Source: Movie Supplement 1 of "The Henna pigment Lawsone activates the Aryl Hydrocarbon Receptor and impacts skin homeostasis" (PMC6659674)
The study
The authors ask how Lawsone acts on skin and on tissue repair, using human keratinocytes, skin equivalents, zebrafish larvae, mice and human volunteers.

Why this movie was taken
It is part of the zebrafish wounding tests. Larvae 3 days post fertilization, from the transgenic line mpeg.mCherryCAAX SH378 mpx:GFP i114 (neutrophils express GFP), were pretreated for 1 h with 10 µM Lawsone or DMSO (vehicle control). They were anaesthetised, a section of the tail was cut with a razor blade, and they were filmed with the drug still present. Left panel: DMSO; right panel: Lawsone. Grey is bright field; magenta is most likely the neutrophil GFP signal in false colour (the movie has no colour key). Spinning-disk confocal, 20x, maximum projections, one image per minute; the printed clock runs from 0 to 299 min. Scale bar 50 µm. The wound is not labelled in the frames shown. Some file frames are repeats.

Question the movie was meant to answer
How do neutrophils move in the wounded tail fin over time, and does their movement differ between Lawsone and DMSO?

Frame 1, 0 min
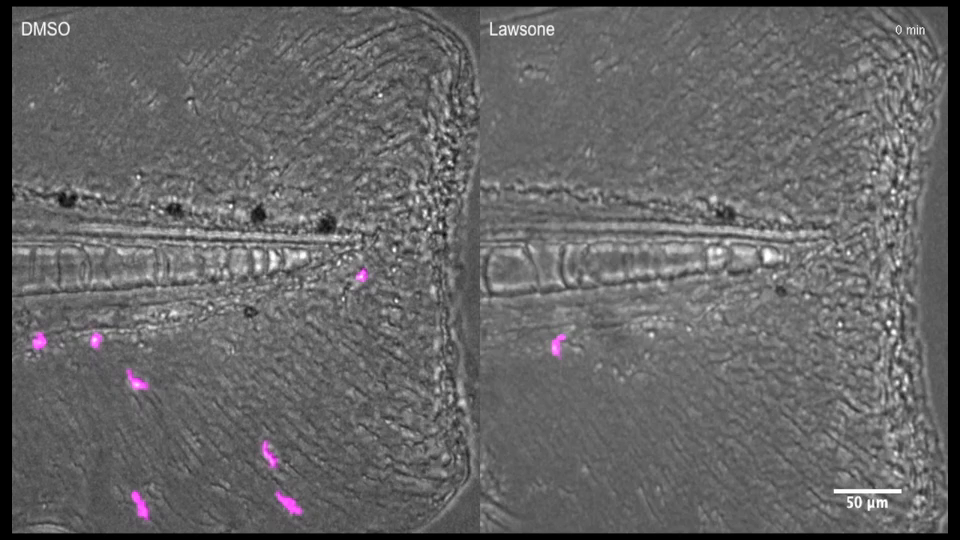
The system is the inflammatory response in a larval zebrafish tail: a thin fin fold of two epidermal sheets around sparse mesenchyme, stiffened by collagenous actinotrichia (the fine oblique striations) and flanking the notochord with its large vacuolated cells. In other work on this model, cut epithelium releases hydrogen peroxide, ATP, lipid mediators and chemokines. Neutrophils from the ventral caudal haematopoietic tissue and circulation then crawl through the fin to the wound, clear microbes and debris, and often leave again. The test is whether Lawsone, a redox-active naphthoquinone, alters this recruitment, patrolling or departure.

The blunt posterior margin, lined with crowded, probably contracted tissue, is most likely the cut; the notochord tip appears intact, so the injury seems confined to the fin fold. In the DMSO larva, seven neutrophils are already in view: two rounded ones along the ventral edge of the tail axis, one just beyond the notochord tip and four in the ventral fin, mostly elongated as crawling cells are. None is yet at the margin. The Lawsone larva shows one neutrophil, beside the ventral tail axis. The hour of pretreatment could explain this gap, but so could variation between two single fish or an unstated delay after cutting. Direction of travel cannot be judged yet.

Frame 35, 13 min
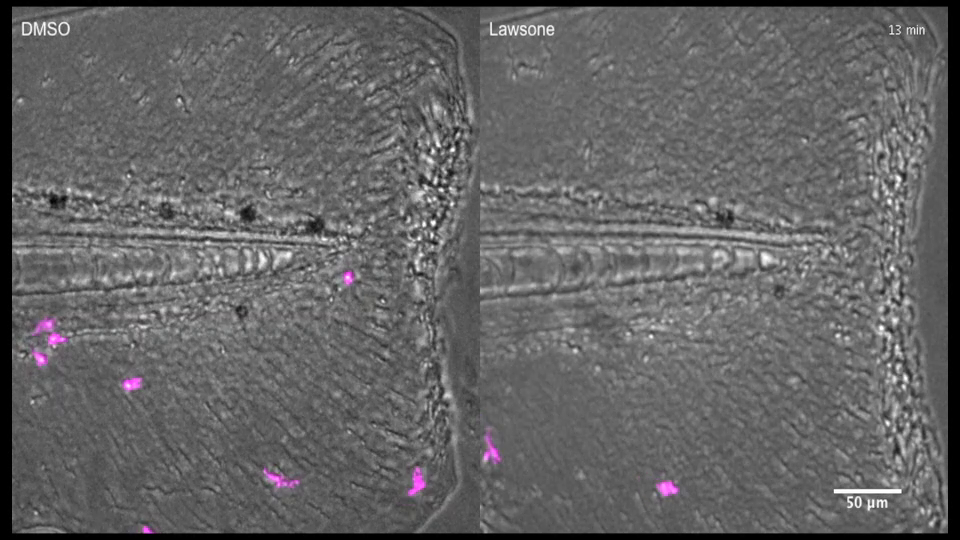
Neutrophils in both larvae are now crawling, but only some respond to the wound. In the DMSO larva, one cell from the ventral fin turns and runs posteriorly about 100 µm, roughly 8 µm/min, to the ventral corner of the cut. That supports reading this margin as the wound and suggests chemotaxis. Its neighbours differ: one advances only slightly, another stays put and rounds up, and the cell by the notochord tip moves only with the tissue. One cell at the ventral axis edge crawls anteriorly, away from the cut, joining two others, one newly in view. Such a mixture probably reflects uneven cue detection or local patrolling.

In the Lawsone larva, the single neutrophil lingers by the axis for about 4 minutes, then heads obliquely into the ventral fin, roughly parallel to the actinotrichia, at about 10 µm/min overall. A second enters anteriorly. Lawsone therefore does not abolish motility here, although neither cell has reached the margin. In the DMSO fin, refractile tissue bunches behind the cut, probably through continued epithelial contraction.

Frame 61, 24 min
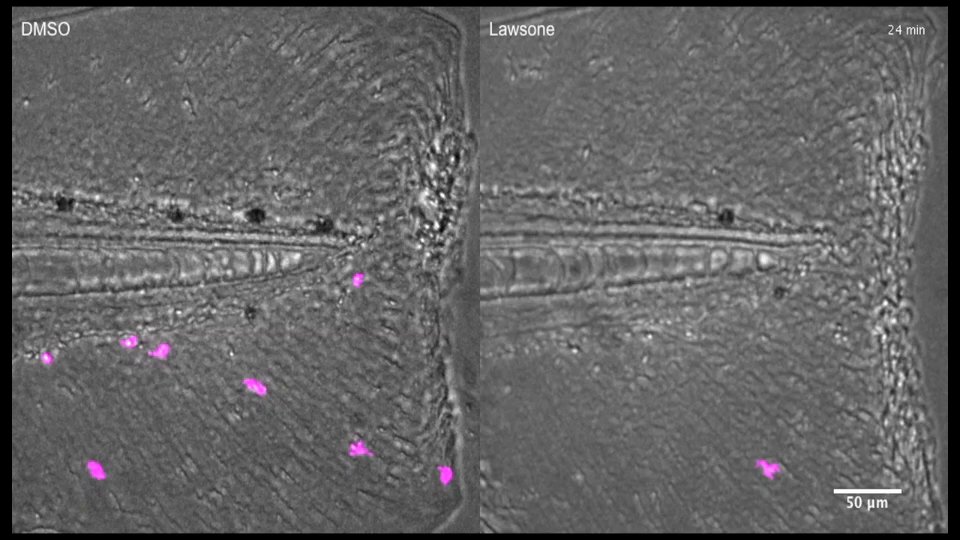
The DMSO larva now mobilises neutrophils from along the tail axis, so its cells appear to start their response at different times. Two of the three clustered by the ventral axis crawl posteriorly at about 5-6 µm/min and a third, in the fin, at about 8 µm/min, while the remaining axis cell and the one by the notochord tip only drift with the tissue. The earlier pausing may therefore have been a delayed response, perhaps as the wound cue spread. The first arrival settles at the cut within a few minutes and rounds up, suggesting local retention. Recruitment is still mixed: one cell nears the margin then turns dorsally, and another crawls anteriorly along the actinotrichia, away from the wound.

In the Lawsone larva, one neutrophil takes a winding route, ventral, dorsal, then posterior, netting about 7 µm/min toward the margin without reaching it; the second leaves anteriorly. Motility is comparable, so the main difference so far is cell number.

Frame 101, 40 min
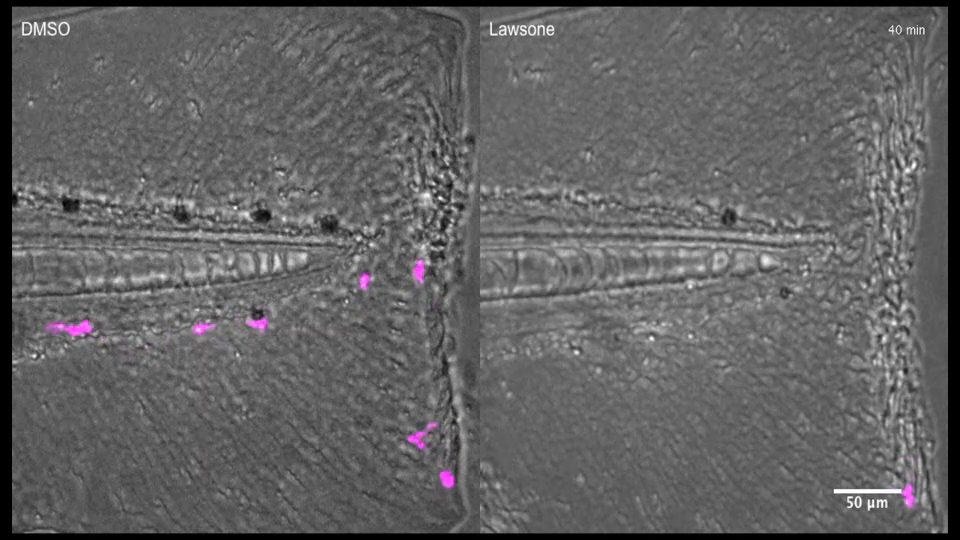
The wound is now capturing neutrophils in both larvae. In the Lawsone larva, the lone cell runs almost straight to the margin at about 9 µm/min, arrives by about 35 min, then turns and follows it ventrally. Directed migration therefore survives Lawsone in this cell, although no further recruits appear.

In the DMSO larva, a mid-fin neutrophil crawls obliquely at a similar speed to the tissue behind the cut, beyond the notochord tip. The cell that had turned dorsally resumes toward the margin and stays there, branched and probing, near the rounded first arrival, which remains in place. The cell that had headed anteriorly reverses but joins the ventral tail axis instead of the wound. There, two neutrophils advance, touch and then separate, making little further progress; cell contact or competing local cues could explain the stall. Of four axis cells, only three are distinct at the end, probably because two overlap. The cell by the notochord tip remains nearly stationary.

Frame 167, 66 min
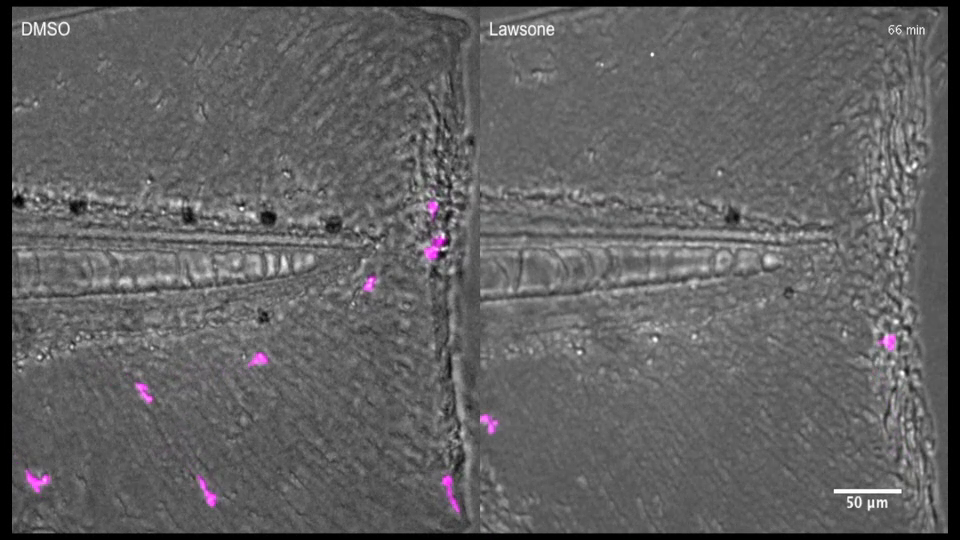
The DMSO larva's inflammatory response is now building by successive recruitment, with the notochord-side wound tissue as the main collecting site. The two posterior axis neutrophils, stalled earlier, crawl on at about 9-10 µm/min, one after the other. Each touches the stationary cell by the notochord tip for a minute or two, then passes it, and they reach the cut by about 57 and 60 min. Three cells now cluster there. Their shared route suggests a common permissive path or a relayed attractant; in other zebrafish wounds, clustering neutrophils amplify recruitment with leukotriene B4 (PMC7372224). The anterior axis pair first backtracks, but four neutrophils, some newly entered, now occupy the ventral fin, three having advanced posteriorly at about 7-9 µm/min. At the ventral corner, the branched cell merges with the first arrival; only one is then distinguishable, through overlap or exit.

In the Lawsone larva, the arrived neutrophil turns back near the ventral end and patrols dorsally along the wound at about 9 µm/min, so it has not been retained at one spot. A second neutrophil only now enters the ventral fin.

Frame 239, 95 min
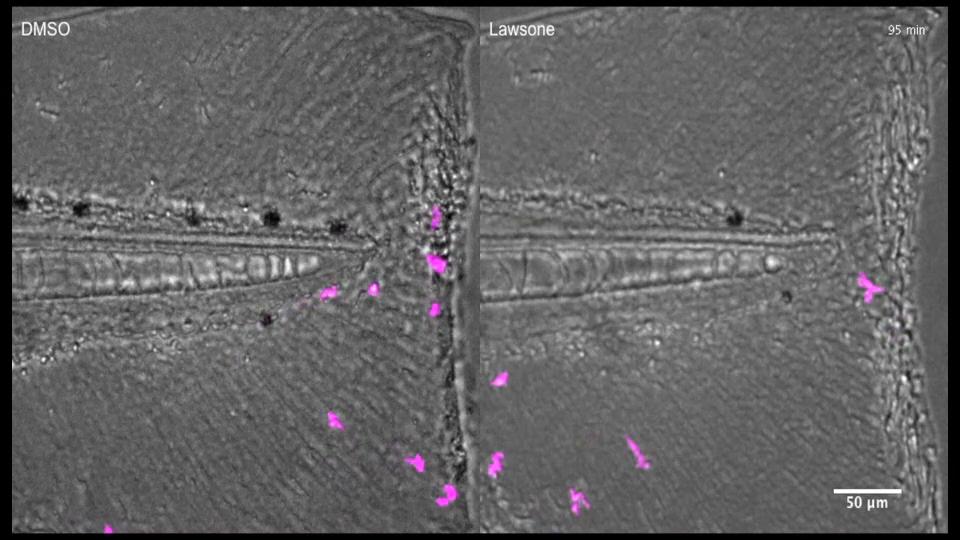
The Lawsone larva now mounts a delayed second wave: neutrophils in its ventral fin rise from one to four between about 84 and 95 min. The drug therefore does not block entry here, and the gap in cell number narrows to five against roughly nine. None of the newcomers has reached the cut; the earliest keeps crawling at about 8 µm/min but loops, gaining only some 40 µm in 25 min, so it lacks direction rather than speed. The wound neutrophil pauses for about 15 min, then crawls dorsally and ends branched just inside the margin, so its retention is loose.

The DMSO larva keeps its notochord-side cluster, probably through local retention signals. One fin neutrophil apparently sprints there by 76 min (about 13 µm/min), rounding up ventral to the cluster. Another climbs to the tail axis and follows the earlier recruits' route toward the stationary cell, supporting a shared path. Two more approach the ventral corner and meet; one continues toward it while the other apparently turns back dorsally and anteriorly, so approach remains reversible. The corner cell makes a short ventral excursion, then returns.

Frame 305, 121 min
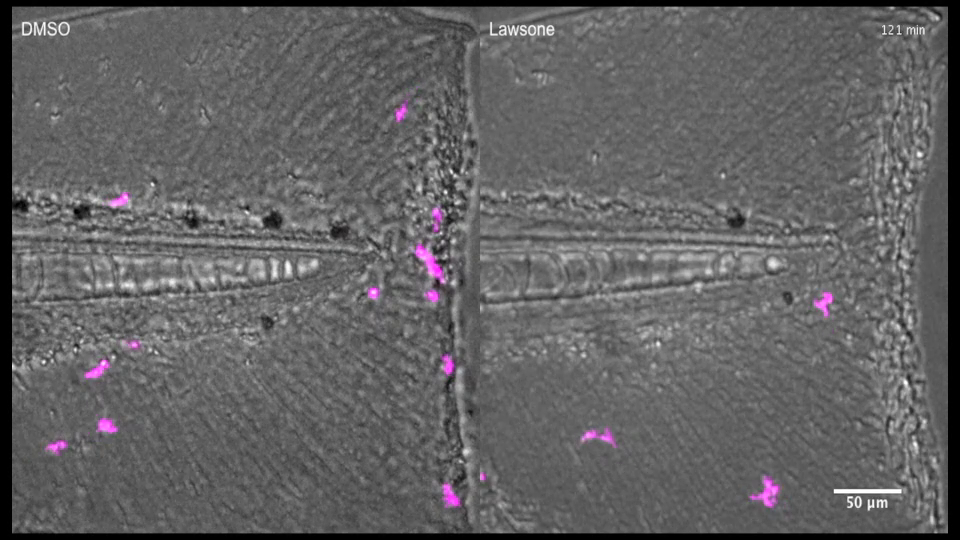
The wounds now diverge in occupancy: the DMSO cut gains neutrophils while the Lawsone cut loses its only one. In the Lawsone larva, that cell crawls ventrally into the margin, dwells until about 112 min, then elongates and withdraws at about 10 µm/min to just beyond the notochord tip. This is reverse migration, though a return is still possible. The second wave patrols the ventral fin, its furthest members still about 100 µm from the cut, so here entry and speed seem less limiting than sustained attraction or retention.

In the DMSO larva, the axis cell joins the notochord-side cluster. Another, apparently from the fin, passes the cluster, reaches the dorsal wound by about 116 min, then turns anteriorly. A neutrophil leaves the ventral corner, loops through the fin and settles mid-margin, so cells sample several sites before stopping, probably following local gradients. Four neutrophils now occupy the anterior ventral region, and one follows the dorsal axis at about 5 µm/min, widening the supply.

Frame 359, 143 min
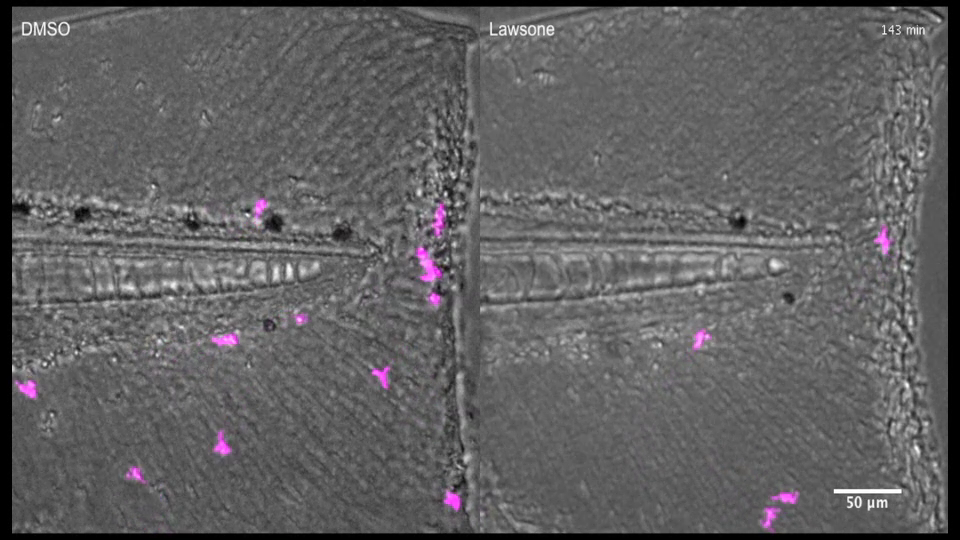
The Lawsone wound regains its neutrophil, so the earlier withdrawal was a temporary excursion and the cell can still respond to wound cues. It lingers just beyond the notochord tip until about 128 min, then crawls back at roughly 7 µm/min, re-entering the margin tissue by about 136 min. One second-wave cell climbs about 120 µm to the ventral axis edge at about 8 µm/min; two repeatedly meet and part in the far ventral fin. Supply to the cut therefore remains thin.

In the DMSO larva, the dorsal wanderer swings back at about 13 µm/min and merges with the notochord-side cluster, reinforcing this as the favoured retention site. Retention is not universal: the mid-margin cell retreats about 50 µm into the fin, while the corner cell stays put. Three neutrophils converge by the ventral axis; two then file posteriorly along the shared route, while the third turns back ventrally. The long-stationary cell by the notochord tip, fully rounded since about 100 min, loses its label within one minute, at 133 min, without moving and some 45 µm from the cluster. That speed argues against crawling away and suggests sudden lysis, though a jump out of the imaged depth cannot be excluded.

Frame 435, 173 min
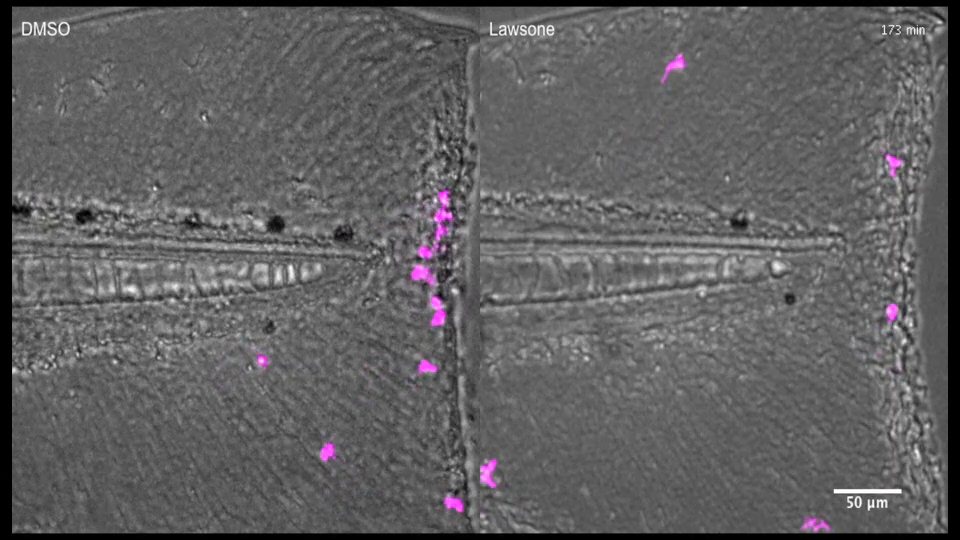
The two wounds now separate by retention more than by speed. The DMSO larva empties its nearby reserve into the cut: a dim axis cell reaches the ventral end of the notochord-side cluster by about 151 min, the former mid-margin cell by 160 min and another axis cell by 163 min. The dorsal-axis cell loops through the dorsal fin, approaches at about 10 µm/min and joins by 173 min, while one more nears the margin. About nine cells now line the wound or its edge, and only two remain in the fin, consistent with strong local retention and perhaps neutrophil-derived attractant.

The Lawsone larva also recruits efficiently: its axis neutrophil reaches the cut by 157 min and a ventral-fin cell by 163 min, both at roughly 10-15 µm/min. Retention then fails abruptly. At 170 min the rounded axis arrival loses its label within a minute, leaving a faint ring, and by 173 min the fin arrival has crawled some 45 µm along the margin and rounded up in its place. The loss looks like lysis; attraction to the remains is a guess, though in other zebrafish tail wounds rounded pioneer neutrophils expel their contents as others gather (PMC8298094). The original wound cell makes another brief excursion, then settles more dorsally, and a newcomer wanders into the dorsal fin.

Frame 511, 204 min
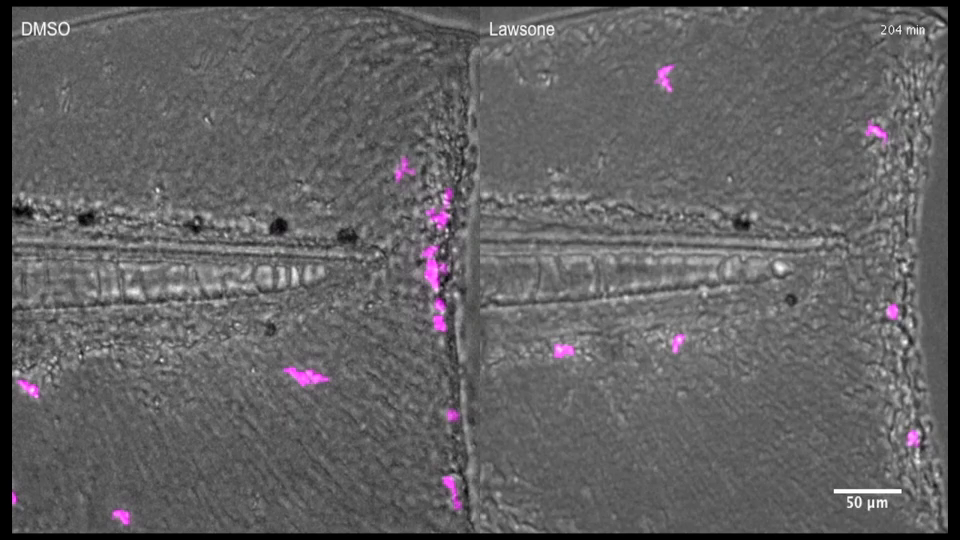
The response is now close to a balance of arrival and departure, and the DMSO wound still holds far more neutrophils. Its notochord-side cluster persists as a nearly continuous group and absorbs the cell that had neared the margin by about 182 min, probably through shared local retention cues, but retention is leaky. Its ventralmost cell crawls about 40 µm ventrally along the margin from 181 min and returns by about 193 min. By 198 min another protrudes anteriorly, then crawls about 50 µm dorsally into the fin. Two axis and fin neutrophils converge and run posteriorly; one apparently reaches the ventral wound by about 190 min at roughly 10 µm/min, while the other turns back to meet a newcomer. More cells enter anteriorly, so supply continues.

In the Lawsone larva, a ventral-fin neutrophil reaches the cut by about 193 min at roughly 7 µm/min and then settles further ventrally. One rounded wound cell hardly moves for the whole interval, so stable retention is possible with Lawsone. The dorsal wound cell retreats about 50 µm, loops, and returns to the margin's edge. Two others approach partway, then divert to the ventral axis, so sparse, reversible recruitment keeps occupancy low.

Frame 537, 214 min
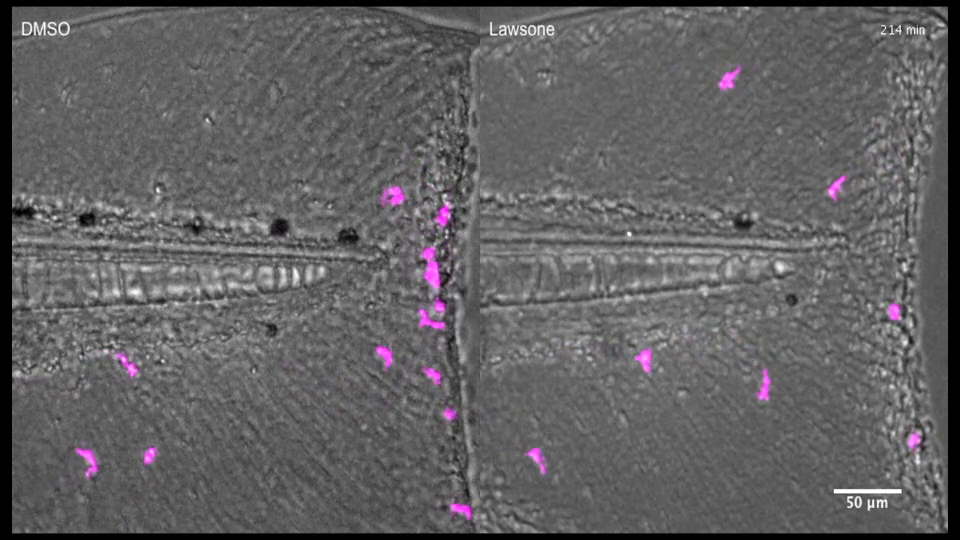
The DMSO wound keeps drawing neutrophils while its retained cells remain restless. The elongated body in the ventral fin resolves into two neutrophils by about 208 min, consistent with the meeting inferred earlier. Both then crawl posteriorly at roughly 7-9 µm/min, the leader stopping just short of the cut, so contact did not prevent onward migration. The dorsal emigrant rejoins the cluster by about 208 min, but it, or a neighbour it touched, withdraws again by 213 min. Cells at this end probably sit where attraction only weakly outweighs exploration. The notochord-level core barely moves, and the ventralmost cluster cell, rounded until then, extends a branch anteriorly.

The Lawsone wound gains no cells. Two rounded neutrophils stay put, but the dorsal one leaves the margin after about 209 min, travelling some 50 µm back toward the notochord tip. Both axis cells advance posteriorly, one veering into the ventral fin, and a newcomer enters anteriorly. Motility and supply therefore persist, while occupancy stays low.

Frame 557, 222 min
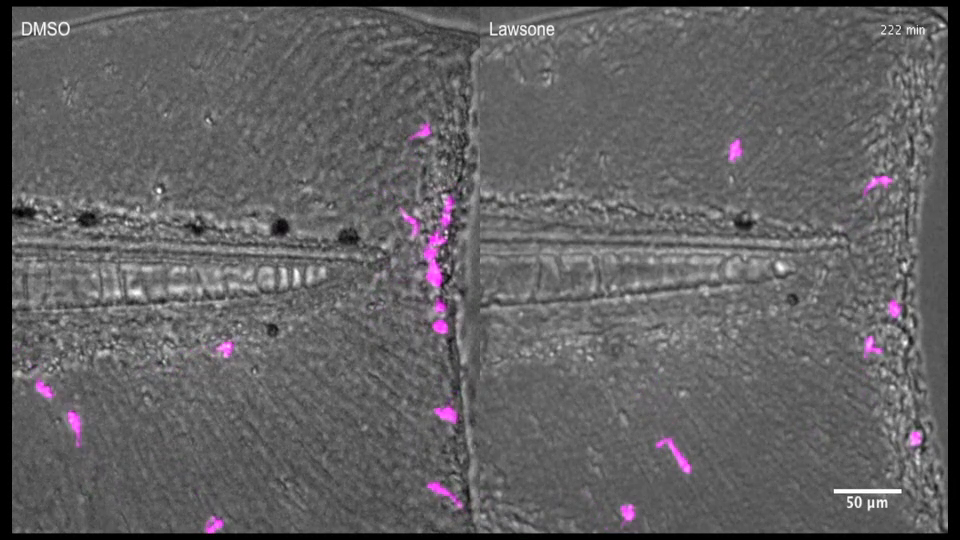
The DMSO wound keeps redistributing its neutrophils along the margin, while the Lawsone wound gains an occupant. In the DMSO larva, the two fin recruits part company. The leader continues to the ventral margin by about 217 min and joins the cell already there, the two overlapping by 222 min. The trailing cell turns dorsally about 50 µm short of the cut, skirts the margin tissue and joins the notochord-level core by about 221 min, travelling at roughly 13 µm/min. It bypasses nearer wound, which fits a stronger local attractant at the core, perhaps neutrophil-derived. The dorsal withdrawing body resolves into two neutrophils: one explores dorsally near the margin, the other returns to the cluster's edge. One axis cell runs posteriorly along the shared route at about 9 µm/min, and another enters.

In the Lawsone larva, the fin neutrophil that had veered from the axis reaches the wound tissue's inner edge by about 221 min, netting 10 µm/min. The dorsal cell turns back beside the notochord tip, again probing the margin's edge, and the two rounded cells stay put. Directed recruitment thus persists, but from few cells; the other ventral-fin cells move without clear homing.

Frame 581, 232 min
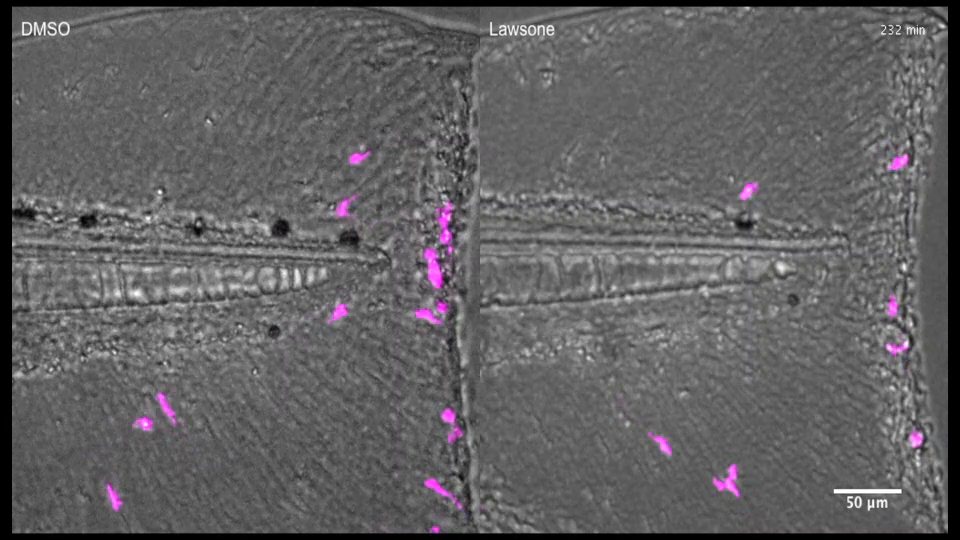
The DMSO wound now loses neutrophils from its dorsal end, while the Lawsone wound holds four, the most noted so far. In the DMSO larva, the two dorsal cells that had probed beside the cluster both crawl about 50 µm anteriorly, one slowly from the start, the other mainly after about 227 min. This looks like reverse migration, though earlier emigrants returned, and it supports weak retention there. The notochord-level core holds, but its ventralmost rounded cell elongates anteriorly at the end. Supply continues: the axis neutrophil advances about 90 µm along the shared route at 9 µm/min. In the fin, however, one cell runs at similar speed away from the cut, and two others meet and part, suggesting patrol rather than homing.

In the Lawsone larva, the new arrival enters the wound tissue and explores locally, the dorsal cell re-enters the margin, and both rounded cells stay put. Retention is therefore stronger than it appeared earlier. The ventral-fin pair still wanders, while the dorsal-fin cell pauses beside the tail axis.

